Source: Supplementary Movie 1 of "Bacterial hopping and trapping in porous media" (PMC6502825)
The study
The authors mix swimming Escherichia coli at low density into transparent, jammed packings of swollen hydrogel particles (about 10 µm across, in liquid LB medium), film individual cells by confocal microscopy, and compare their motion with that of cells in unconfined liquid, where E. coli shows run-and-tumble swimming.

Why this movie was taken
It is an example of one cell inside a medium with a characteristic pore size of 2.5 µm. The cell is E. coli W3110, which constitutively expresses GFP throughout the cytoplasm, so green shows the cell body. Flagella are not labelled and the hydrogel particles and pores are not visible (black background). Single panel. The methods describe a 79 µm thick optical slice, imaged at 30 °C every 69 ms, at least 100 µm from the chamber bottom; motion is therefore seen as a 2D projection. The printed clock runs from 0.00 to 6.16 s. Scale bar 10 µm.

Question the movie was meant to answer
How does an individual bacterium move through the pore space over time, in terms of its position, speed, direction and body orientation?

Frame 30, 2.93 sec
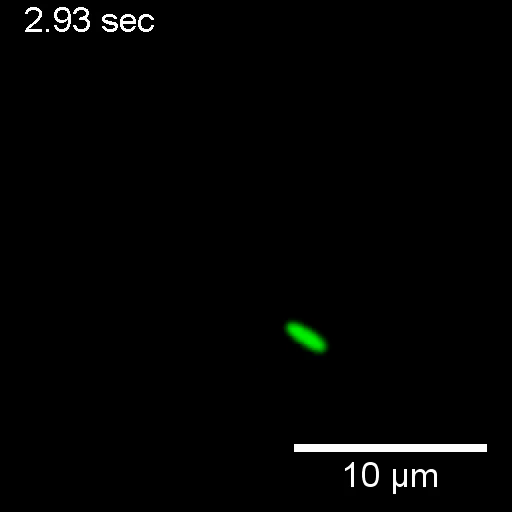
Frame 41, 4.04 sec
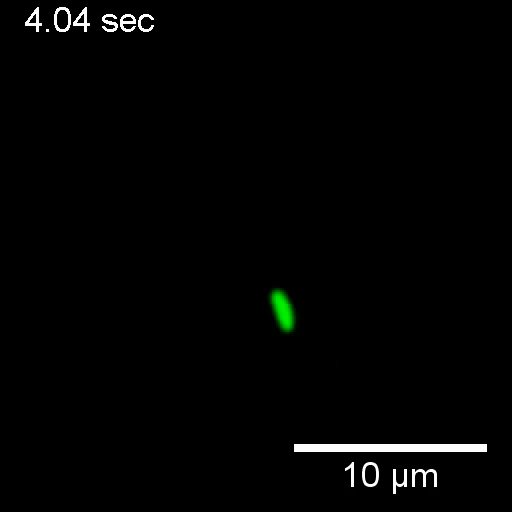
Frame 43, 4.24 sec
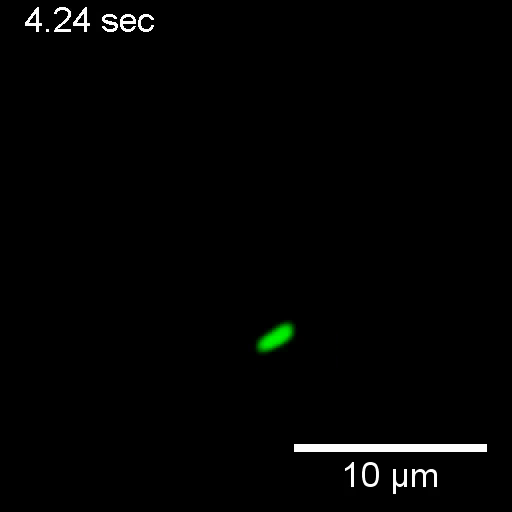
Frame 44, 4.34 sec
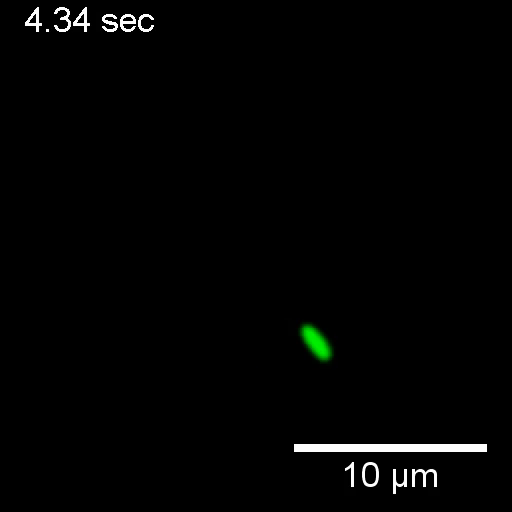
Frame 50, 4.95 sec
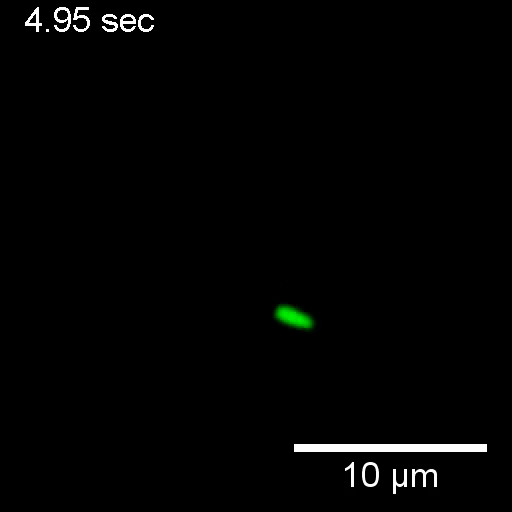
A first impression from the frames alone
Two parallel traps lie too close together for a thick gel wall between them. Seen: the rod is held with nearly the same axis in two spots about 1.6 µm apart, only about 1.3 µm apart measured across the body. Subtracting a body just under 1 µm wide leaves roughly 0.4 µm between the two outlines, far less than a 10 µm hydrogel particle. The cell also lay or moved freely just beside the first spot (frames 28-30 and 43). Inference: in projection the first spot does not look like a snug slot closed on both sides. It may be one broad wedge between two particles, gripping the rod in depth at several points along its mouth. Alternatively the two spots differ in depth, the packing shifted, or snagged flagella or surface contact hold the cell. This questions the simple reading that a trap is a pore as narrow as the cell.

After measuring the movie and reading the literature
Two neighbouring resting spots in one gel pocket
One swimming bacterium was held twice in one spot and once in a nearly parallel spot 1.7 micrometres away and backed out each time, which could mean two resting places in one gel pocket, but neither the depth of the cell nor the gel itself was imaged.

The two tests that would settle this cannot be run: the movie has no depth and the gel is invisible. What follows rests on one cell, one pair of spots and three holds.

The reader's geometry is right. The cell was held twice in A (frames 32-39, 44-48), returning within 0.04 µm, and once in B (54-60), 1.72 µm away and 1.34-1.36 µm across the body, with axes 6.6° apart. These values do not depend on threshold. The gap between outlines does: 0.36 to 0.77 µm, 0.57 µm near half maximum.

Is A closed on both sides? Not beside its rear half, which the cell crosses in other poses. The flanks of its front half are almost unvisited, which neither proves nor excludes a wall. Frame 43 is a fast pass 2 µm away.

How the cell leaves is the clearest behaviour. In all three A/B exits, and in 5 of 5 exit steps above 0.9 µm in the movie, it backs out tail-first. That fits dead ends. Whether it is gripped at the entering end is less sure. The swing point lies toward that end in 5 of 7 holds but clearly so in only 3 of 7; A's second visit shows nothing, B is borderline, and two holds run the other way or show none. The single holds in Movies 2 and 3 do swing about a point away from the flagellar bundle, but neither movie has a neighbouring pair.

Two seats 1.7 µm apart fit in a nominal 2.5 µm pore, and another pair here lies 0.7 µm apart. I favour one irregular pocket with two dead-end seats, at about even odds. Two holes at different depths is the main rival: the slice is 79 µm thick, and matching body width is only a weak, uncalibrated hint. The reader's two-particle wedge, in its ideal form, predicts about 26° between the rods, not 6.6°. Packing shift is unlikely, since the authors saw no pore change and another spot is revisited within 0.11 µm. Parallel axes alone would arise by chance about one time in nine.

The paper already describes traps as tight or tortuous and leaves their geometry for later work, so the reader's target is narrower than the paper's claim. The nearest paper, PMC12205082, reports dead-end traps left the way they were entered. What remains new is a single measured pair of seats, cause untested.

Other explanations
1. Two separate narrow holes at different depths (about 27%). For: the 79 µm slice hides depth; the gap is mostly unvisited. Against: matching width, weak evidence only.

2. One smooth wedge around the contact of two 10 µm particles, the reader's favoured form (about 10%). For: it allows many neighbouring seats. Against: two radially pointing rods 1.36 µm apart on an ideal contact ring should differ by about 25-27°; 6.6° was measured. Flattened contacts, irregular grains or oblique rods could evade this, so only the ideal form is disfavoured.

3. Snagged flagella or surface contact setting the spot (about 9%). For: flagella unlabelled here; pores are shorter than the flagella, as reviewers noted; the weak pivot results leave this open. Against: 0.04 µm return to A, and pivots in Movies 2-3 lie away from the bundle.

4. Packing moved between A and B (about 4%). For: the gel is soft, 3-140 Pa shear modulus, and A was not revisited after B. Against: the authors detect no pore change over about 30 min; another spot is revisited within 0.11 µm across this interval.

Chance: two random axes agree within 10° about 11% of the time, so parallelism alone is weak.

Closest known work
Nearest: PMC12205082 (opened by keyword). P. putida in agar; traps attributed to dead ends and cavities, cells often leave the way they came, turn angle peak at 180°. Same: dead-end hold and backing out. Different: species, agar, no neighbouring spots or body axis in the passages read.

PMC6502825 (source, opened): same cells and gel, tight or tortuous traps; no neighbouring-trap geometry.
PMC13092526 (opened by keyword): E. coli trapped in visible cracks and concave dead ends in microfluidics; mainly elongated cells, walls known.
PMC8648790 (opened by keyword): simulated active polymers in dead-end pores, freed by reversal.
PMC13188907 (opened by keyword): P. aeruginosa body confined while its flagellum swings between pores; bears on the flagella rival.
PMC7326100 (abstract only): E. coli swarm cells back out of jams.

Left as new: only one measured pair of near-parallel holds 1.7 µm apart, in one cell.

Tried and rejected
- 'Nose pinned in all holds': tested on all 7 holds and rejected as a general claim (3 of 7 clear). My earlier pooled A value (0.34 µm) hid that the second visit shows nothing.
- Simulated active rod in packed 10 µm spheres: 0.008-0.017 holds per track, failed its positive control, not used.
- Brightness as depth clue: peaks near 243 in held frames suggest display clipping; 79 µm slice.
- Body width as depth clue: weak only; varies 18.7-20.3 px among holds, uncalibrated.
- Drift: rejected by returns of 0.04 and 0.11 µm.
- Threshold effect on spacing: excluded; on outline gap: real and reported.

